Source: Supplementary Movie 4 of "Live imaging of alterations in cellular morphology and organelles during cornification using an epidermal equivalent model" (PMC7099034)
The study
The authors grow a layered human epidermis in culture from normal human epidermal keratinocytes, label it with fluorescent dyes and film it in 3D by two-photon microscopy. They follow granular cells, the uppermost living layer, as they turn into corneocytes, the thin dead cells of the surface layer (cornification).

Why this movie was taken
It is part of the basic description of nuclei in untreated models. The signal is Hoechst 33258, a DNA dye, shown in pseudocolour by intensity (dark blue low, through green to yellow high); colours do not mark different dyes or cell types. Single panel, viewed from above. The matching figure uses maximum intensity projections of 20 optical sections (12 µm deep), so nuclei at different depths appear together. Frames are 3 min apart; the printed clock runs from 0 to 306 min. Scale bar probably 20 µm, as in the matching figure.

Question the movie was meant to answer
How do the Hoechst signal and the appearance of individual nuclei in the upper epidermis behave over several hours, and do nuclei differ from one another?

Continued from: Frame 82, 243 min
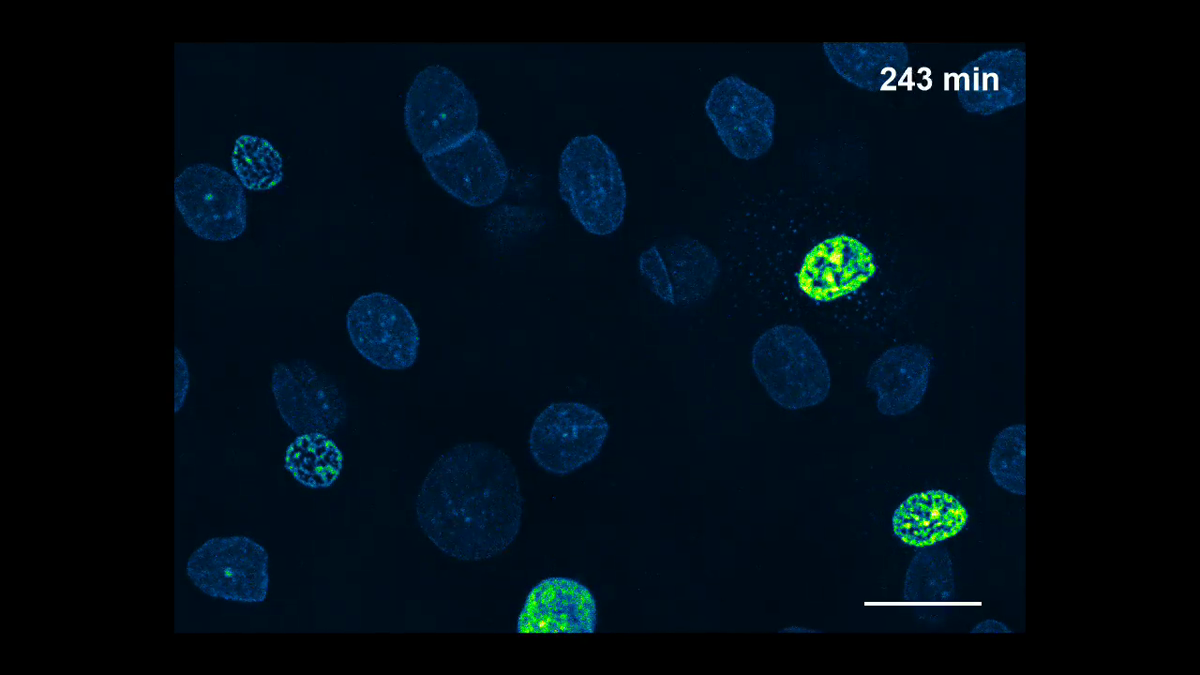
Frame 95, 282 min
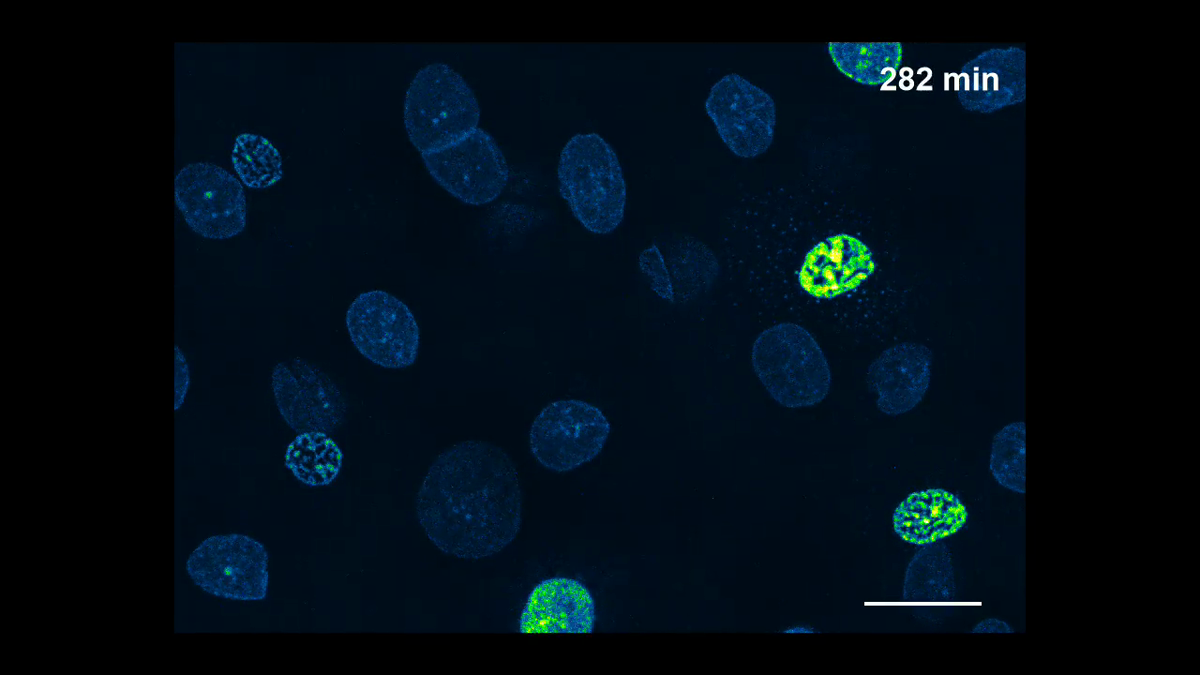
A fourth keratinocyte, cut by the opposite edge of the field, now enters the transition about 55 min after the third. Its nucleus is still weakly stained at 264 min. Foci brighten at 267 min, by 270 min its edge has drawn in by roughly 1 µm with a rim forming, and by 282 min the Hoechst-bright envelope rim is continuous and the interior signal is rising. This is the early pattern seen before, probably chromatin compacting at the lamina and foci as more dye enters. It lies about 110 µm from the third cell, with unchanged weakly stained nuclei between them, so a wave passing from cell to cell is unlikely.

The third cell's nucleus stays bright and patchy, without a rim or the open gaps of the first two. A faint diffuse Hoechst haze now builds in the few micrometres around it, while the nucleus itself does not brighten, so dye or DNA fragments may be spreading into its cytoplasm. The first cell's nucleus dims by about 15% as its gaps widen, which suggests that it is entering the fading phase; the second stays near its brightest, with its halo of dots. Both small clumped nuclei dim further within intact outlines, the larger one by about a fifth, consistent with slow DNA degradation, though dye loss remains possible.

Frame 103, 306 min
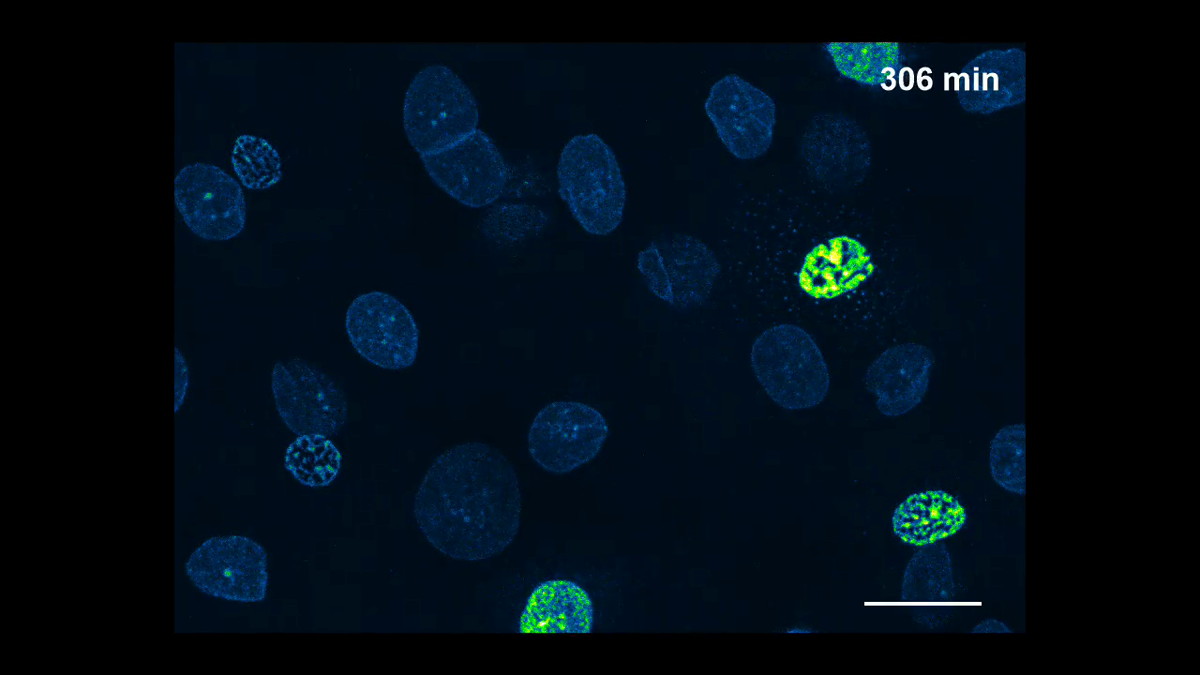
The fourth keratinocyte now makes the same switch as the other three: between 285 and 288 min its continuous envelope rim gives way to patchy Hoechst signal through the interior, which persists to 306 min, a little weaker and with a less even edge. Four repeats of this order, with widely spaced starts, favour a stereotyped programme that each cell enters independently, probably chromatin compacting as dye access rises, then the nucleus flattening. The third cell's signal becomes somewhat coarser and the haze around it strengthens. The second cell keeps its bright clumps, open gaps and halo of dots.

The first cell's nucleus dims again and is now about 13 by 10 µm, the size and brightness that the larger of the two small clumped nuclei had at the start. This makes those nuclei more convincing as the later stage. Both of them dim further, their outlines intact and strands sharp. Faint nuclei near the second cell and beside the touching pair emerge together without rims or foci brightening, so a small depth shift may contribute. Slow DNA degradation remains the better explanation, but no nucleus is followed from first shrinkage to complete DNA loss, so the end of this sequence remains an inference.

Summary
Keratinocytes in the upper layers of this epidermal model enter a nuclear transition one at a time, while most neighbours keep large, weakly stained nuclei. Four cells start, at about 6, 36, 210 and 267 min. In each, the nuclear edge draws in and smooths, Hoechst brightens at foci and the envelope rim, and within roughly 10–30 min the rim gives way to coarse interior signal. Chromatin is probably compacting as more dye reaches the DNA; side views in companion films show the nucleus growing taller at the rim stage, then collapsing into a thin plate at the switch. A slow phase follows in the first two cells: over more than four hours their nuclei lose about another third of their projected area and chromatin separates into clumps with dark gaps. The first cell's nucleus peaks near 144 min and then fades by about a third; the second brightens until about 243 min. Two smaller nuclei, clumped from the start, fade by roughly two thirds or more from their peaks, one from the first hour and the other after about 90 min, within persisting outlines. This suggests DNA degradation, which cornifying cells carry out in normal epidermis, although no single nucleus is followed through all of it.

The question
The movie answers this largely. Nuclei clearly differ: most stay weakly stained for five hours, four brighten at separate times, and two clumped ones fade on different schedules. Comparing 0, 48 and 126 min shows the first two brightening and then clumping; 243 and 306 min show the third and fourth bright. The same frames show the small nuclei dimming while neighbours hold steady and the second cell still gains signal, which argues against general bleaching. Brightening does lead to dimming in one cell: by 306 min the first nucleus has shrunk and faded to about the size and brightness that one clumped nucleus had at the start. What remains open is whether it goes on to lose all its signal. The pseudocolour scale makes the fractions approximate, and Hoechst alone cannot separate DNA amount from packing or dye access, or prove cornification.

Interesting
First, nuclei lose about a fifth of their projected area, and their creases, before most of the Hoechst rise. This could mean an early change in nuclear volume or cytoskeletal tension. I am fairly sure of the order in the first two cells, less so in the two cut by the field edge. In rat keratinocytes, nuclei rapidly lose volume before they are degraded, and this requires actomyosin (PMC8184862), so actin or myosin inhibitors with 3D volume measurement and lamin and calcium reporters would test it.

Second, only the second cell gains a halo of Hoechst-positive dots, emerging from about 126–144 min and still multiplying to about 243 min. They may be mitochondrial DNA, dye-filled vesicles or nuclear fragments. The dots are certain, their identity is not. A faint diffuse haze around the third nucleus after its switch may be related, and a companion film shows a similar cloud beside a brightened nucleus. Mitochondrial and lysosomal dyes plus mitochondrial DNA labelling would separate these.

Third, the small netlike body overlapping one nucleus loses half its signal by about 75 min and is nearly gone by 200 min, while that nucleus stays unchanged. It could be the last remnant of an overlying cornifying cell's nucleus, the end stage missing from the sequence above, or a micronucleus being degraded. The loss is clear, though drift out of depth is possible. Separate optical sections, a membrane label and DNase inhibition would help.

